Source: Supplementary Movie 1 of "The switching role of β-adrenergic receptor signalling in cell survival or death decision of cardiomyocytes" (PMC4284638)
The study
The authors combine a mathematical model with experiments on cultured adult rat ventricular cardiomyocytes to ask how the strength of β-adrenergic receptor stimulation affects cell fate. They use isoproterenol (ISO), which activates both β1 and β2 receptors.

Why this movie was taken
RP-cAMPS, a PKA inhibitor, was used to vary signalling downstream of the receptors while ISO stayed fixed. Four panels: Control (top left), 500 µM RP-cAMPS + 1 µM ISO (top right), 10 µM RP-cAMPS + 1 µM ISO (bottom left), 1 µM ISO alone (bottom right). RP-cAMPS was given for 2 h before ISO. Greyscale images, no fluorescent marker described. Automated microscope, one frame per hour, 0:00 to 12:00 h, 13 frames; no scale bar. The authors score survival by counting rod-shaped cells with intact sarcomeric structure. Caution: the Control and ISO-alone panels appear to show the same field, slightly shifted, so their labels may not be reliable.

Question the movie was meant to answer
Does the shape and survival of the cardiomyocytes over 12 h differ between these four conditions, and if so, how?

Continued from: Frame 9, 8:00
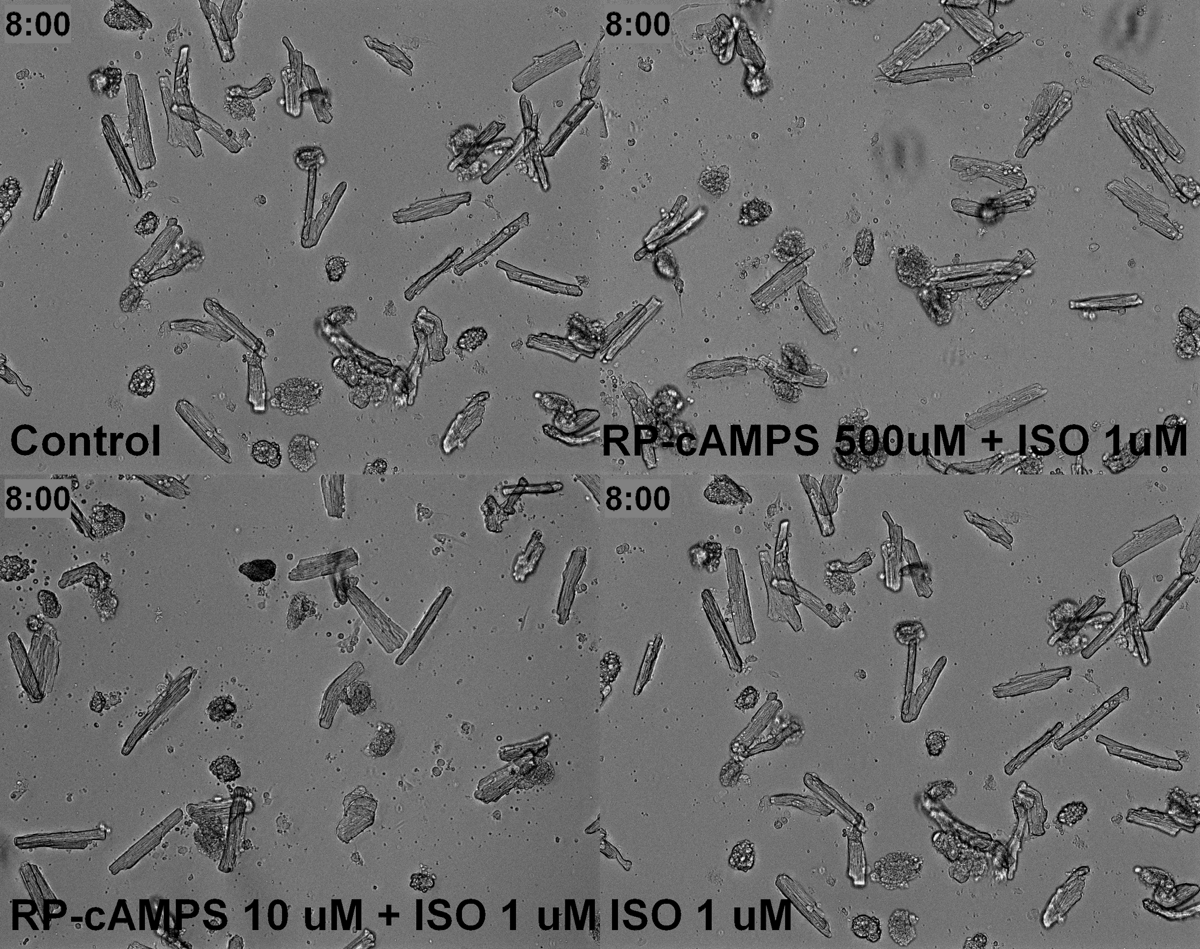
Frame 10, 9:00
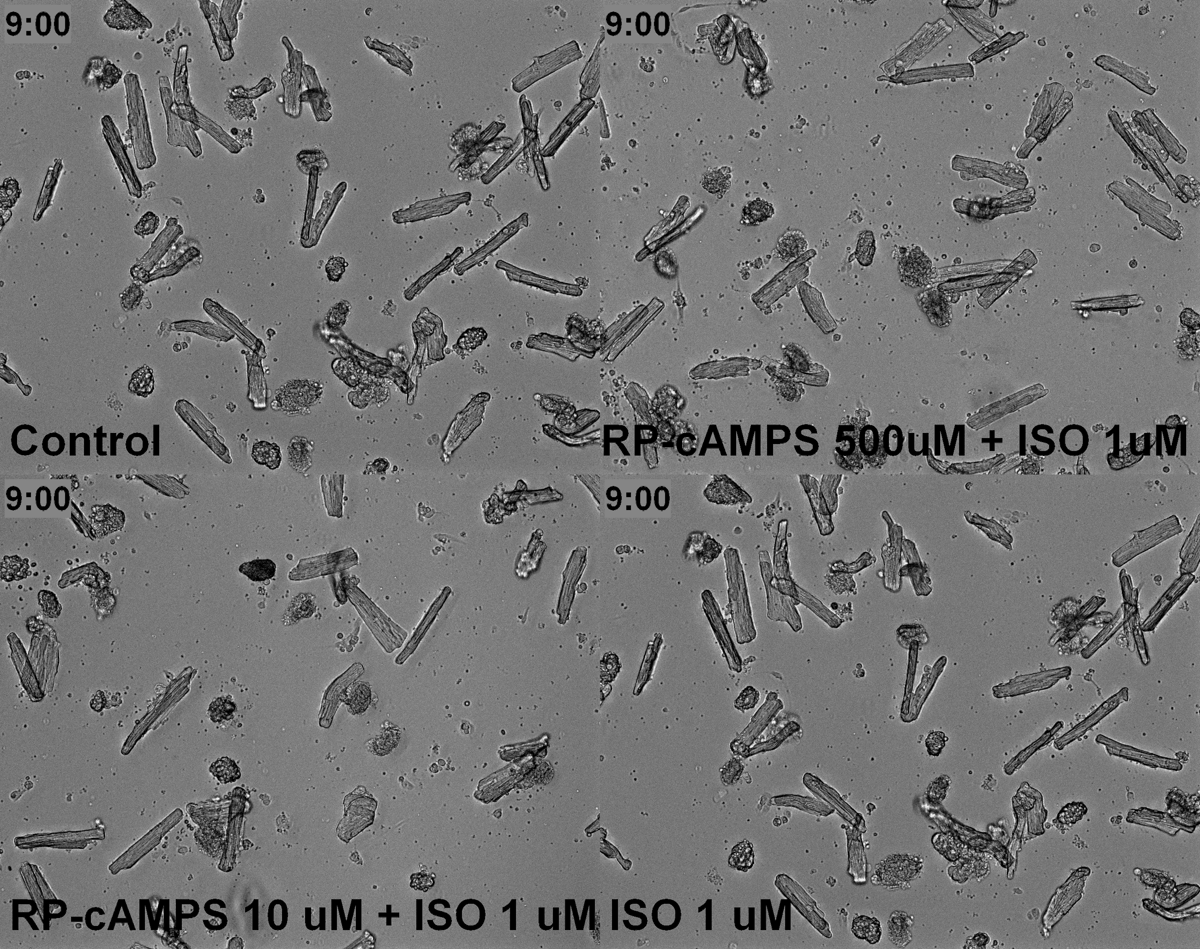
Failure in the touching group at 10 µM RP-cAMPS now involves all three rods. The forked cell that crumpled last hour is a lumpy, blebbed mass, the slanted rod against it has contracted into a dark, contorted body, and the horizontal rod lying across that one changes within the hour from smooth and slender to broader and ragged. Hypercontracture fits the first two well. The third could also have been rolled or dragged by its contracting neighbours. The sequence suggests that distress passed along the contacts; in paired myocytes, hypercontracture is reported to spread by sodium passing through gap junctions (PMC12325465), but a shared local stress could produce the same order.

The bright, curved cell below remains short and blebbed and does not re-extend, as expected of an irreversible contracture. The rod bent from the start survives, and elsewhere the long rods hold their length and lengthwise striation, so most cells still have enough ATP and calcium control to avoid contracture.

At 500 µM, the two blurred bodies have left, supporting the idea that they were floating cells. The greater number of visible particles mainly reflects a return of focus. The shared Control/ISO field loses no clear rod, so PKA dependence remains unresolved.

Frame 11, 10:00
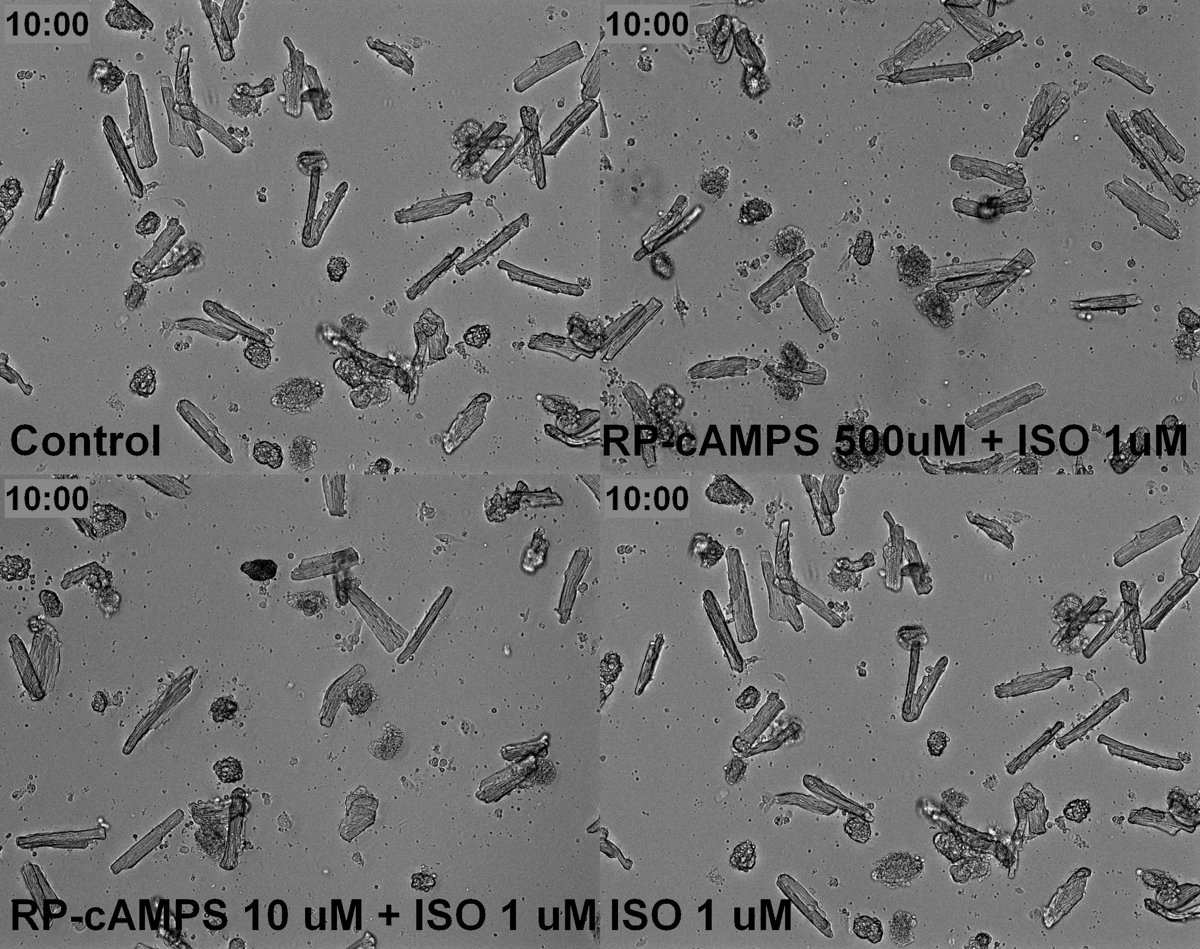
A myocyte in the shared Control/ISO field has lost its relaxed state within the hour. At 9:00 it was an upright, square-ended rod hanging from the tip of a slanted neighbour; by 10:00 a compact, granular, rounded body sits near that junction, while the two adjoining rods keep their length. This fits hypercontracture: crossbridges probably locked as calcium rose or ATP ran out, pulling the cell toward its attached end. The body's position at that end makes chance replacement by a drifting dead cell less likely. In another group of the same field, the pointed upper tip of a steep pair of overlapping rods has drawn in and become blunt. Both panels show these events, so they cannot be assigned to ISO.

At 500 µM RP-cAMPS, most rods persist, but a rod, or two end to end, under a dark body present from the start is now about 17% shorter from tip to tip than at 0:00. That is probably a slow contracture, partly hidden by the body. At 10 µM, the three failed rods stay contracted, as locked crossbridges would predict, and the bright, curved cell is still shortening; the rod bent from the start survives. PKA dependence remains unresolved.

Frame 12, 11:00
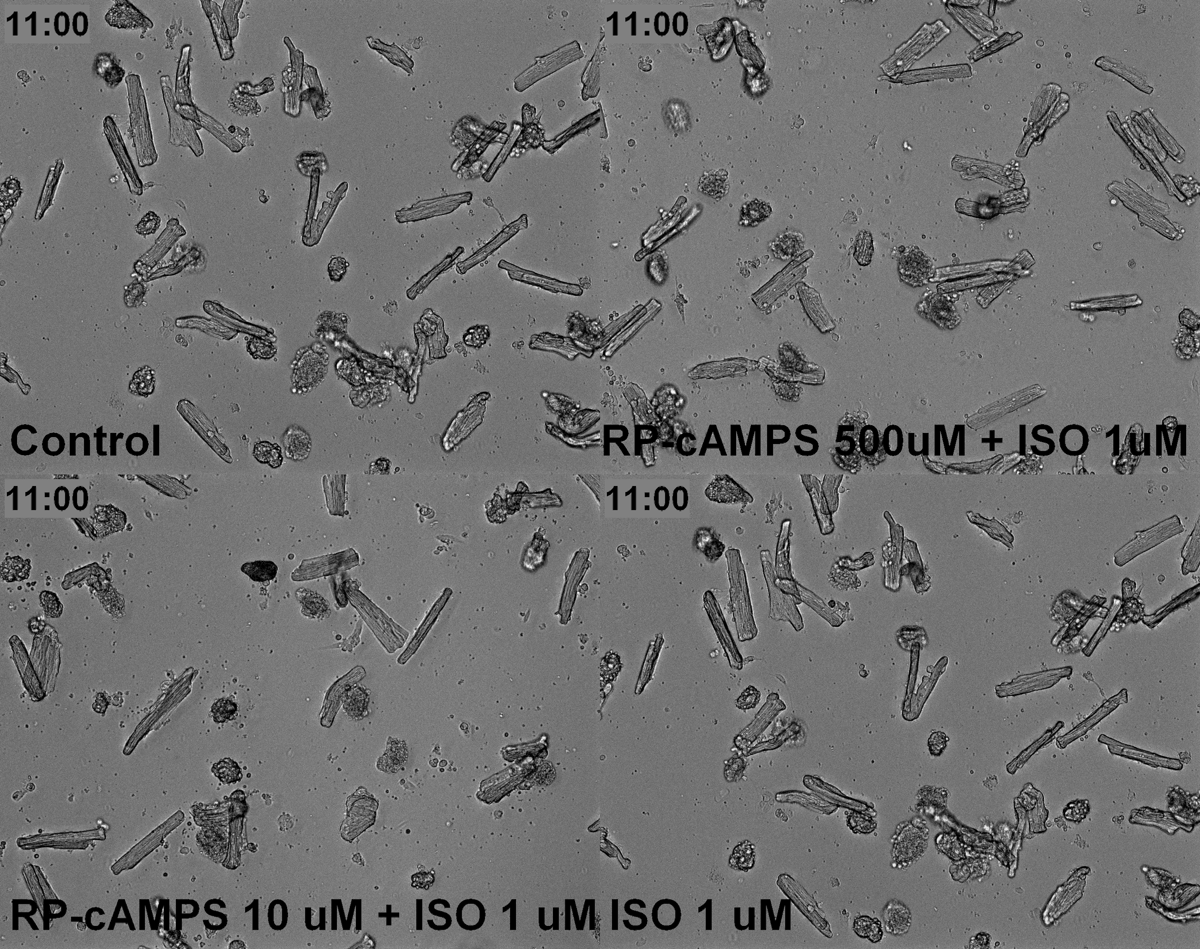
Another myocyte in the shared Control/ISO field has lost its relaxed state. At 10:00 the lower of two overlapping, steep rods between the granular clump and a slanted neighbour was still a long, smooth-ended rod; by 11:00 a short, granular, heavily blebbed body lies at the crossing, below the blunt stub of the upper rod. Hypercontracture fits best, with locked crossbridges crushing the myofibrils in under an hour. The slanted neighbour turns by roughly ten degrees and its near end hooks, perhaps tugged by the collapsing cell. In a separate group, a leaning rod that has been shortening slowly is now about a fifth shorter than at 0:00, with a ragged, blebbed tip. Both panels show these events, so they cannot be credited to ISO. Nearby, a large granular dead cell has drifted against the lower clump, confirming that loose bodies move between frames.

At 500 µM RP-cAMPS, the main rods persist. The rod beneath the long-standing dark body shortens again, and its exposed half looks more granular, which strengthens the reading of a slow contracture; its neighbour gains small blebs or debris at one end without shortening. At 10 µM, no further rod clearly fails in this hour, and the rod bent from the start holds. PKA dependence remains unresolved.

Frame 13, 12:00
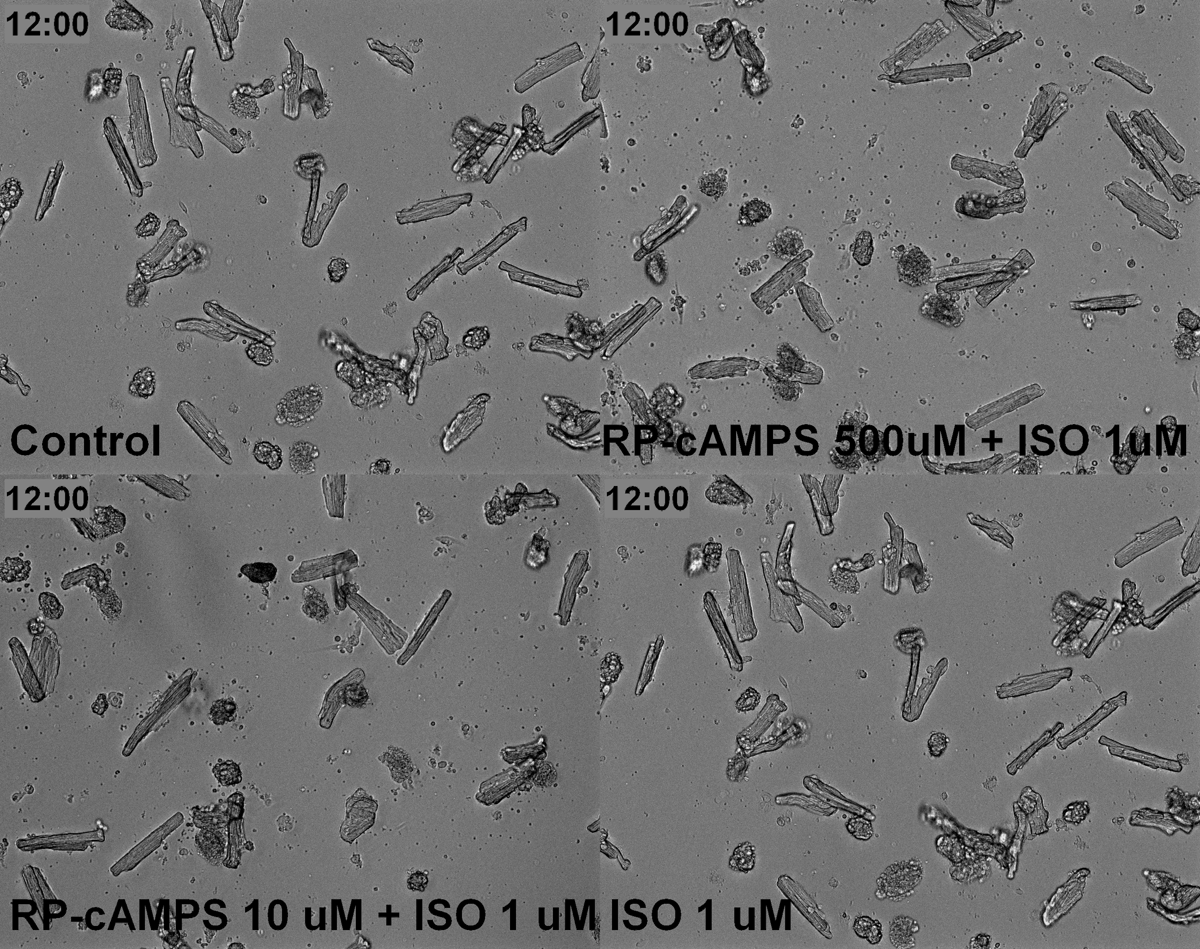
Contracture continues through the final hour, now in cells that had been deteriorating slowly. At 10 µM RP-cAMPS, in a stack of crossed rods, the broad horizontal cell breaks into blebs and loses its straight edges, while the upright one across it is shorter and darker than before. Both had been drawing in for several hours, so the end stage looks like contracture giving way to membrane failure. The granular body beside the rod bent from the start looks smaller and denser, probably because it rolled or partly contracted, while the rod survives.

At 500 µM, the granular body now lies along one end of the slowly shortening rod, whose exposed half is blebbed. At about three quarters of its starting length, that rod has probably failed, though overlap hides part of it. In the shared Control/ISO field, the large granular cell that had drifted against the lower clump has come away again, so collapsed cells grip the dish poorly.

Over 12 hours most rods survived in all three distinct fields. The shared field lost rods mainly by abrupt collapse, the 10 µM field lost the largest share, mostly by slow or clustered contracture, and 500 µM lost the fewest. That would fit protection by strong PKA inhibition, but one field per dose cannot establish it.

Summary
Adult ventricular myocytes stay rod-shaped while ATP and calcium control keep their aligned sarcomeres relaxed. ISO raises cAMP and activates PKA, which boosts calcium cycling. In other work, sustained drive overloads calcium and locks crossbridges, crushing the cell into a blebbed mass. RP-cAMPS tests how far this depends on PKA.

At 0:00 each field holds many intact rods beside dead, rounded cells. In the shared Control/ISO field, four of about 30 rods collapsed within single frame intervals, by 3:00, 5:00, 10:00 and 11:00, and a leaning rod slowly lost about a fifth of its length. At 500 µM one slender rod vanished by 6:00, probably detached, and one rod beneath a dark body shortened by about a quarter, mostly after 8:00.

At 10 µM about five to seven of roughly 23 rods failed. A straight edge rod kinked by 1:00 and shrank to under two thirds of its length by 12:00; a bright, curved cell rounded up; three touching rods crumpled or grew ragged between 8:00 and 9:00; and two crossed rods shortened, one blebbing by 12:00. The rod beside a round cell was bent from the start and survived. Intact rods nearby kept their length within about 2%.

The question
The movie does not answer the four-way question, and gives a modest hint about dose. Control and ISO alone are one recording, aligned within a pixel in every frame, so ISO toxicity cannot be judged here. In this paper's other recordings labelled 1 µM ISO (the siControl and metoprolol comparisons), roughly half or more of the rods are lost by 12 h, far more than in the shared field. That field may therefore really be Control, although preparation or transfection could differ. Between the two trusted labels, 500 µM lost a smaller share of rods than 10 µM (compare 0:00 with 12:00), which fits protection by strong PKA inhibition. Chance, overlap and detached cells could also explain it: there is one field per dose, no RP-cAMPS-only condition and no trustworthy control. Counts are by eye.

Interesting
First, collapse may pass between touching myocytes, but not always. Three touching rods at 10 µM failed in sequence within about two hours, whereas the upright rod lost by 10:00 in the shared field left both adjoining rods intact. Hypercontracture is reported to spread between paired myocytes by sodium passing through gap junctions (PMC12325465); local stress or mechanical pulling are alternatives. My confidence is low, with one cluster. Dye transfer and calcium imaging of touching pairs, with and without gap-junction block, would test it.

Second, failure has two tempos: abrupt collapse within an hour, and contracture creeping over many hours, seen in several cells in all three fields. Regional contracture or uneven attachment could slow it. I am fairly confident of the pattern and unsure of the cause. Minute-scale imaging of calcium, mitochondrial potential and sarcomere length would help.

Third, compact dark bodies turned pale, larger and granular in every field (by 1:00 to 5:00), perhaps when an already contracted cell's membrane ruptures. Settling or turning could mimic this, and a membrane-impermeant dye would show which. A small spindle-shaped cell at 500 µM, present from 0:00, rounded up at 2:00 and re-extended by 3:00; it is probably a fibroblast or other non-myocyte, and vimentin and troponin staining would test that.

